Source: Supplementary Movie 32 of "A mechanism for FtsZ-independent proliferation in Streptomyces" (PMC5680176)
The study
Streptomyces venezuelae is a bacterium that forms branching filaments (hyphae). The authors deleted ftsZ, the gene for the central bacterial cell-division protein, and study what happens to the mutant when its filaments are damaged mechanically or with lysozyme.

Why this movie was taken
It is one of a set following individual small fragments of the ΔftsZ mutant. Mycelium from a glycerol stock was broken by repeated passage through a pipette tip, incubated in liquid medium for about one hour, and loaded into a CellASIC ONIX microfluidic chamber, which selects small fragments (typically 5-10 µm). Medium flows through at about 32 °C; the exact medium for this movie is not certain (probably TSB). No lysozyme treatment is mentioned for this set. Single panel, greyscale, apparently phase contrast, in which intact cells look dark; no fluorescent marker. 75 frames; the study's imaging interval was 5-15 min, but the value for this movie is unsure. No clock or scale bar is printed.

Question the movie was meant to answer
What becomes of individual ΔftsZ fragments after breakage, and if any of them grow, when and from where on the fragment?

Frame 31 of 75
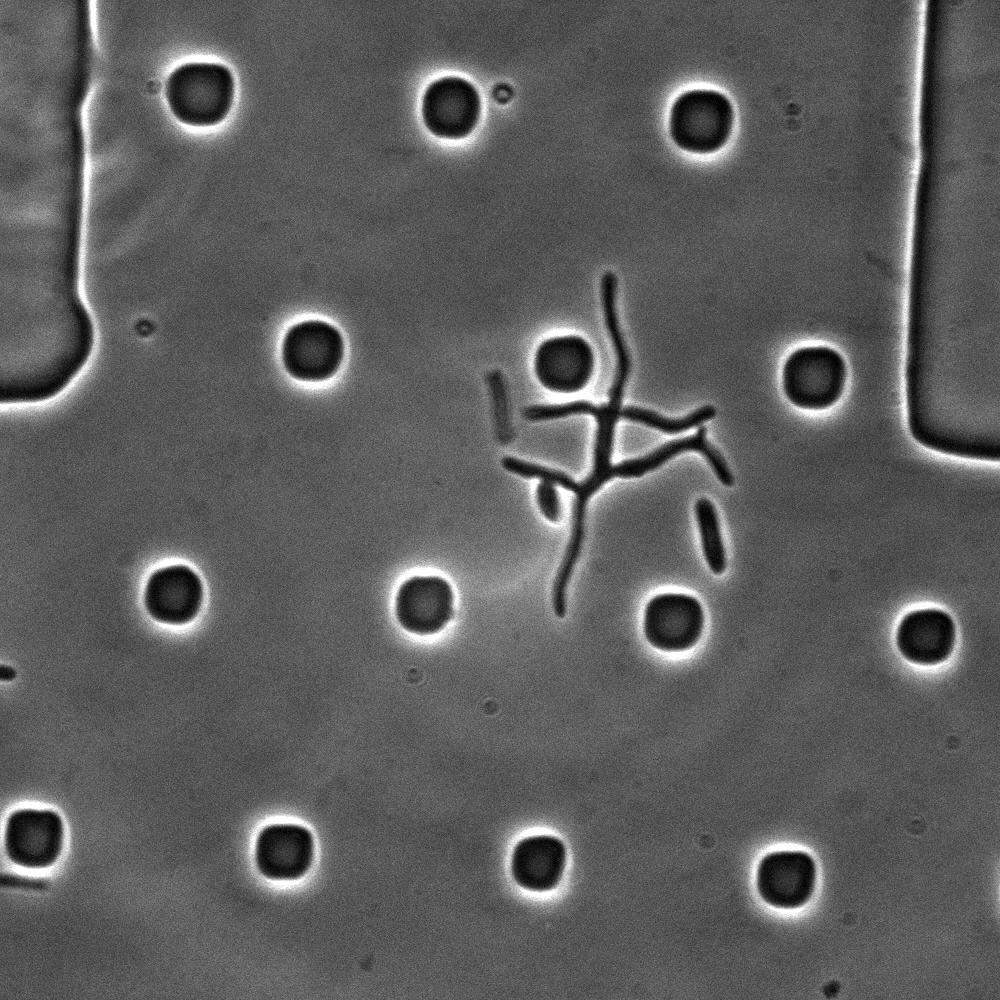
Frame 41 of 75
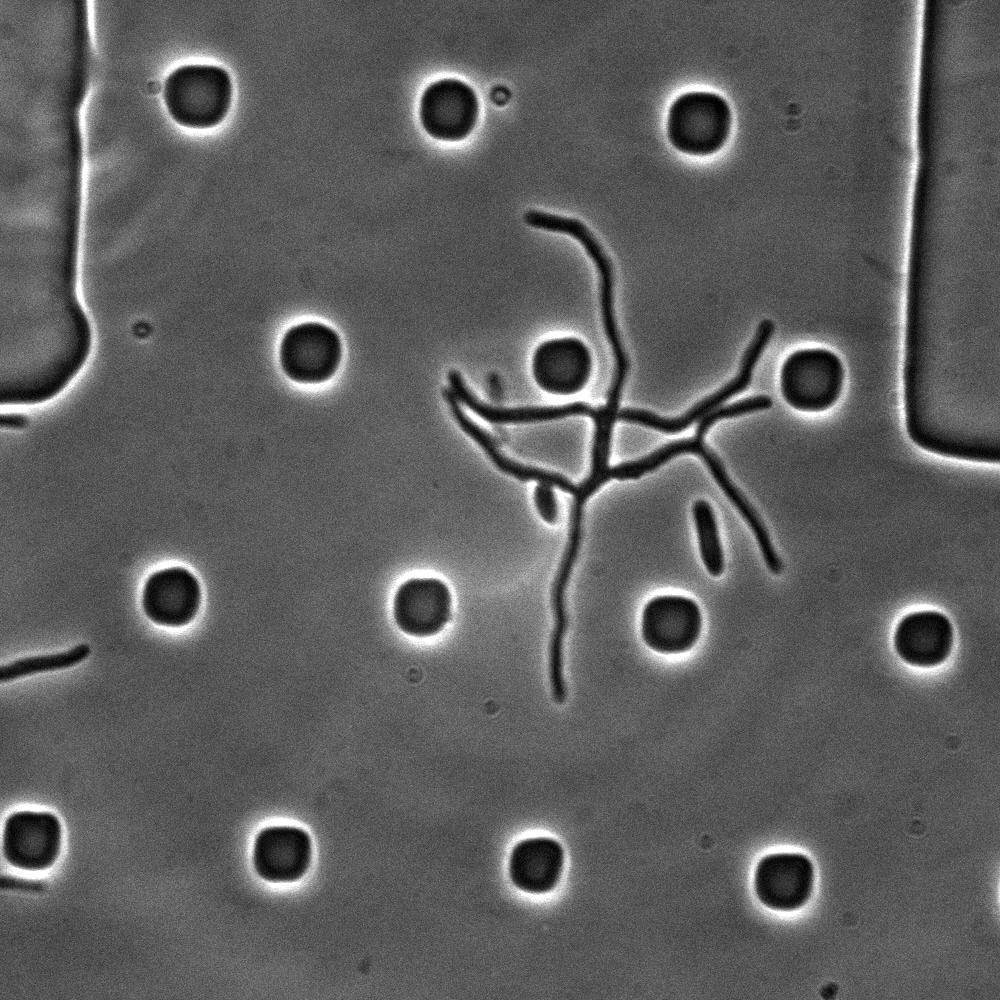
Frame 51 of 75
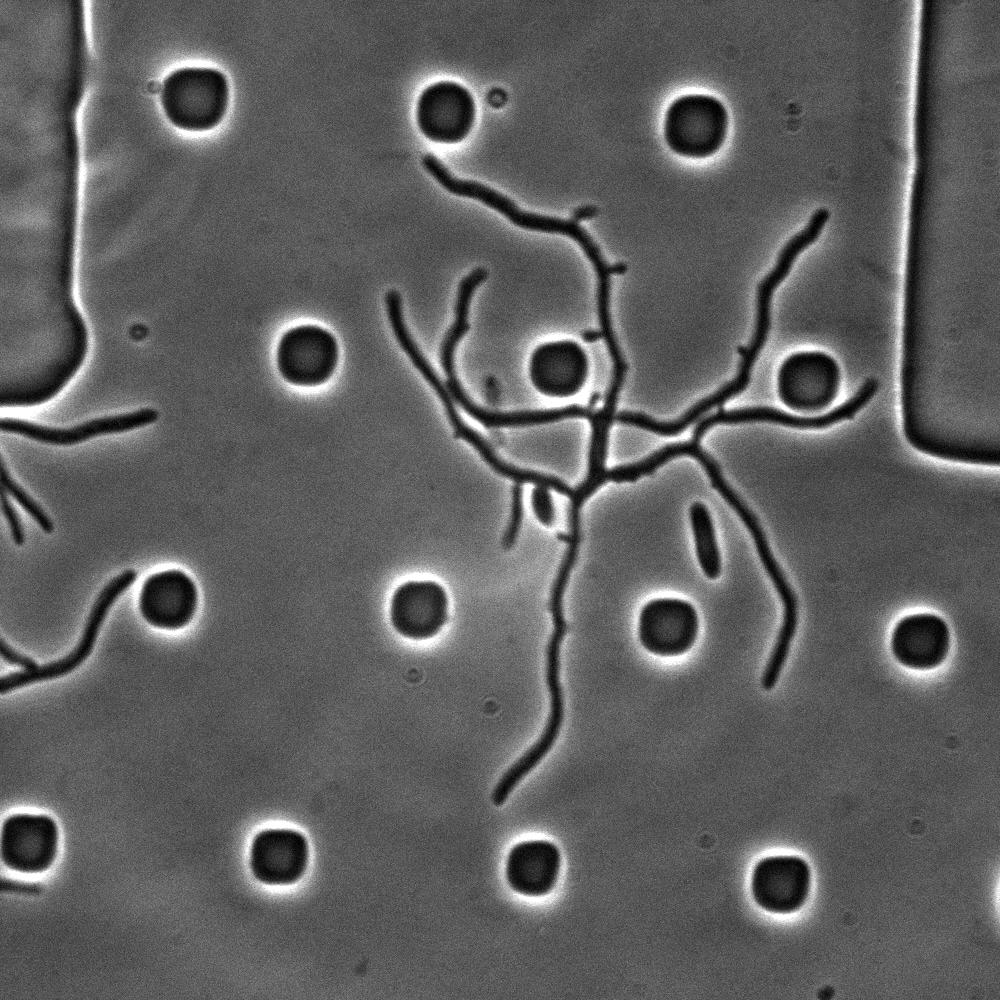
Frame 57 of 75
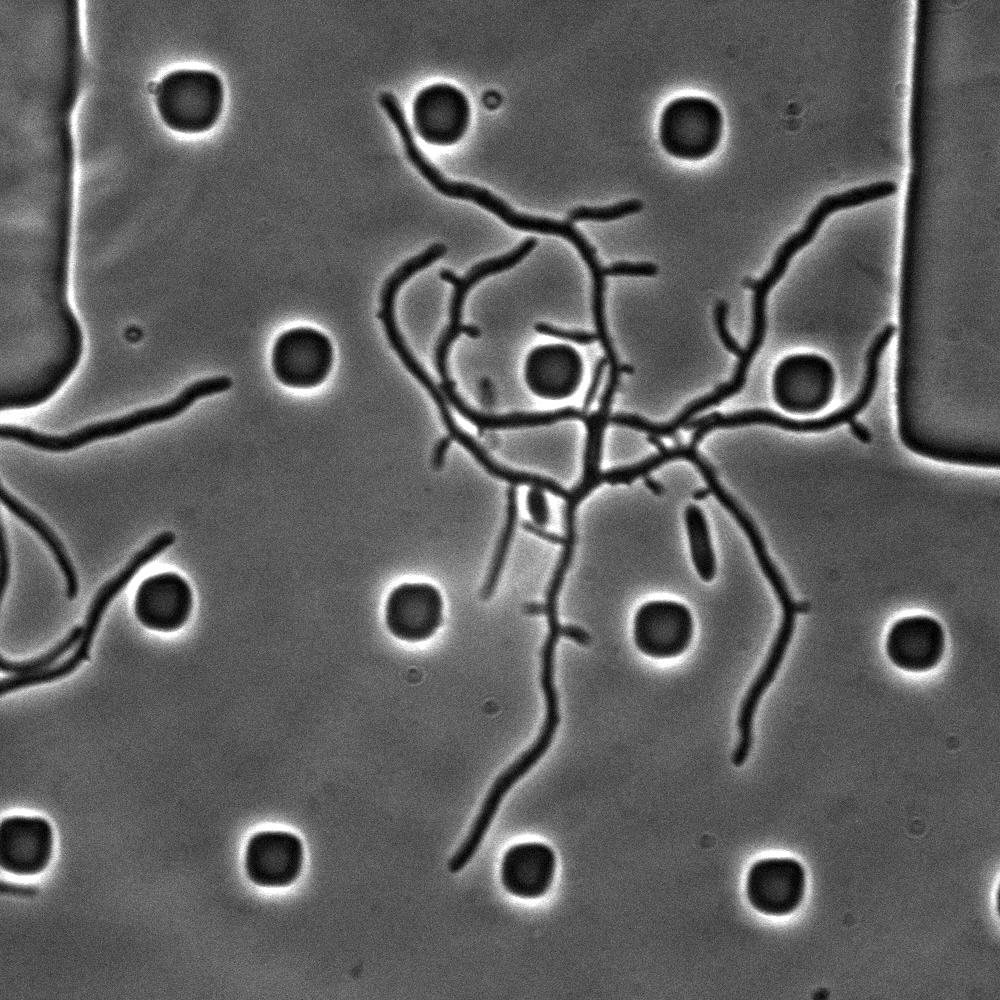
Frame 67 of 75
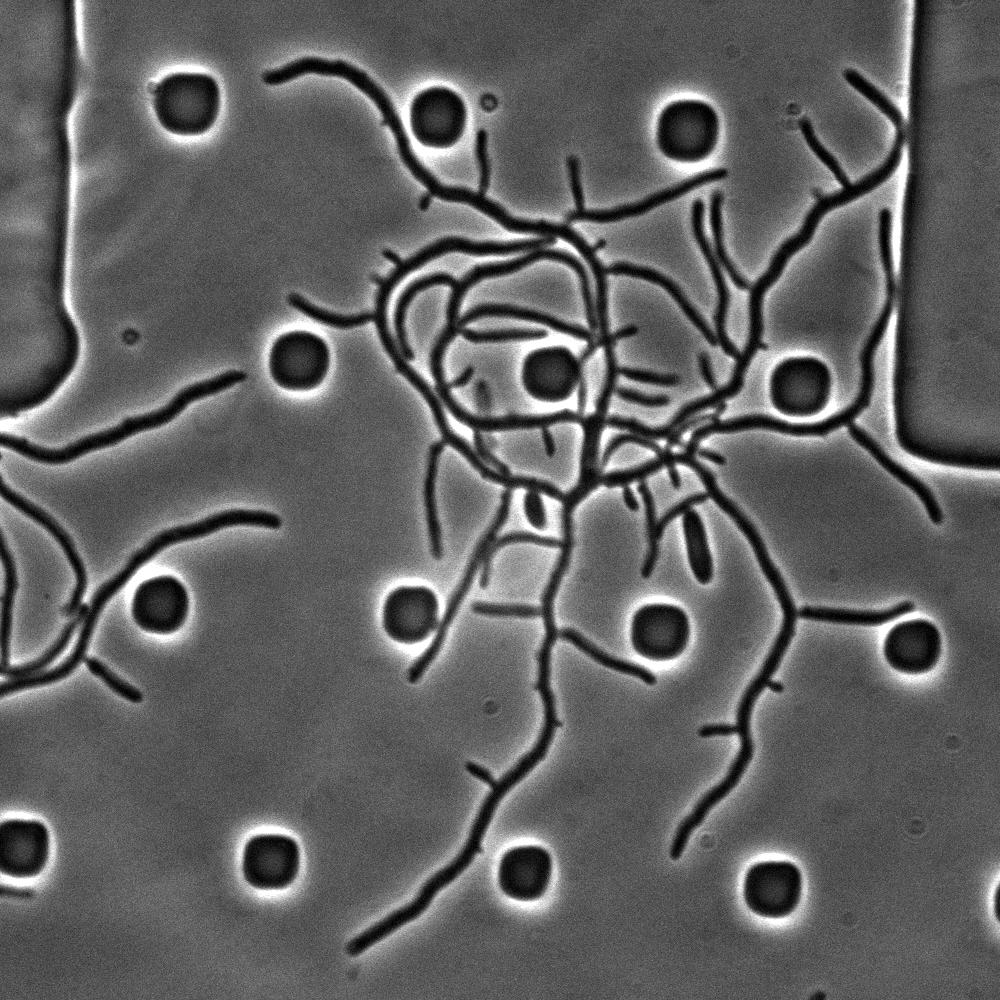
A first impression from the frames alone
A near-synchronous branching burst starts from wall segments of very different age. Seen: between about frames 31 and 43 the mycelium lengthens strongly with almost no new branch. Stubs then break out on several arms within a few frames. On the longest arm, stubs visible by frames 47-49 sit where the tip had been at roughly frame 25 (beside the post), frame 32 (mid arm) and frames 36-38 (outer bend). Waiting times are therefore roughly 22, 15 and 12 frames, yet the stubs appear almost together. Established: in other Streptomyces, DivIVA foci left behind by tips seed branches. Inference: a fixed maturation time for each focus would make older sites fire first, in order. The synchrony instead suggests a mycelium-wide permissive change, such as total size, precursor surplus or a kinase acting on polarity complexes (AfsK has this role in S. coelicolor). Without FtsZ septa the cytoplasm may be shared over long distances, which could help to synchronise sites. Chance is not excluded with so few stubs.

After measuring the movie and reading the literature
Side branching switches on late in one mycelium
In one regrowing bacterial filament network lacking the division protein FtsZ, no new side branch appeared for an hour while the filaments lengthened and sped up, and then branches appeared on wall made anywhere from 20 minutes to nearly four hours earlier, which fits a known start-up phase, although the cause was not tested.

Streptomyces hyphae grow at their tips, so each stretch of wall has a birth date: the frame when the tip passed. One can then ask whether a side branch appears at a set time after its wall is made. Here a broken ftsZ-null fragment regrows into a mycelium with seven main arms, imaged every 5 min. No septate control, DivIVA signal or second mycelium measured in this way was available, so the cause of what follows is untested.

The first reader's observation holds. I registered the frames, straightened each arm and read tip passage and stub emergence from kymographs, checking sites by eye. On the longest arm the tip passed the first three sites at frames 24, 32 and 37, yet stubs emerged at about 45-49. Across the arms, 0 of 40 lateral branches emerged in frames 31-42, 6 in 43-50 and 13 in 51-54; branching then went on steadily. The peak is later than stated. In frames 43-57 the wall at new branches was 4-45 frames old, with no clear age order, although over all events a weak order appears (rho 0.36).

Random initiation would leave frames 31-42 empty with probability at most 0.012, and a rate set by wall age alone predicts 6.6 events there. The windows were picked after seeing the data, and the clustering test loses significance for refractory ages of 15 frames or more.

All seven tips accelerated before branching spread. Early acceleration of primary hyphae is described in S. lividans, and in S. coelicolor branch foci left by tips grow from a common DivIVA pool to a threshold. My inference is that a recovering fragment is first short of growth material, and that sites of many ages cross the threshold once supply catches up. The link is loose: one arm branched before its speed levelled, another about ten frames after.

Two other mutant movies speak partly against it. Branching on new wall also began at about frames 44-48, but older wall fired first, and the old fragment made new hyphae at about frames 27-30 and 39-40, so they have no quiet interval. They were about three times smaller, which argues against a size trigger and leaves elapsed time open. A neighbouring mycelium branched later.

The source paper, in the parts read, sorts regrowth sites and localises DivIVA but does not time branches. This is a modest new case, in one mycelium, of known start-up behaviour. Wild-type germlings with DivIVA imaged would test whether septa matter.

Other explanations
1. Random initiation with few events, picked after the fact, about 20%. For: 29 events to f62, one mycelium, clustering P up to 0.09; one missed bud would weaken the quiet interval (P of 0 or 1 is 0.04 when 5 are expected). Against: P(0) at most 0.012.
2. Elapsed time or a chamber-wide cue, about 17%. For: stubs on new wall start within about f43-48 in Movies 32-34 although skeletons were about 600-750 px in Movies 33-34 and about 2100 px here. Against: a neighbouring mycelium branched at about f59 and f68-71, though its visible wall is younger and one earlier hypha near the edge cannot be traced. Shared start times are not shown; drift and brightness barely correlate between Movies 32-34 (at most 0.32).
3. Polarity kinase such as AfsK, or cytoplasm shared because septa are missing, about 7%. No evidence for or against.
4. Fixed maturation time per focus, about 5%. Against: latency 4-47 frames over all events. For some age effect: rho 0.36 over all events, and age order in Movies 33 and 34.
5. Focus or drift artefact, about 1%. Against: stubs persist and grow long.

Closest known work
Nearest: PMC6262040 (passages opened). S. lividans from spores: primary hypha accelerates approximately exponentially, later branches grow linearly, and total length then rises through branching; it cites earlier reports of this. Same: early tip acceleration before abundant branching. Differs: spores, septate strain.
PMC3297577 (opened in part). S. coelicolor DivIVA foci split from tips, grow and branch; one example about 30 min; 42 of 52 branches traced to splitting; tip-to-branch distance varies. Same: sites left by a tip that fire after a variable delay. Differs: established hyphae; no onset across a mycelium in the passages read.
PMC6727546 (passages opened): software for lengths and tips, method only.
PMC4990651, PMC4909990, PMC8748795 (not opened, abstract openings only): hyphal compartments.
No AfsK paper was found by the two searches.
Left as new: only the dating of wall at each branch site in one delta-ftsZ mycelium, with a one-hour gap before branching on wall of mixed age.

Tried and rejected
Automatic stub detection alone was rejected: ghosts, crossings and drifting bright bands gave false detections, so the list was curated against images. A size trigger was not favoured, since smaller mycelia began branching on new wall at similar frames, but start times may differ and those skeletons include other hyphae. A test for a shared run by drift and brightness was inconclusive. Movies 36 and 37 could not show waiting DivIVA foci: 15 min interval, dense growth, or branching already under way at frame 1. Movie 35, meant as wild-type control, stayed nearly dormant and then branched as a bulging cluster, so it has no long unbranched wall to date. Tip speed in Movies 33 and 34 and Figs 1-3 and 5 were left unexamined when calls ran out.

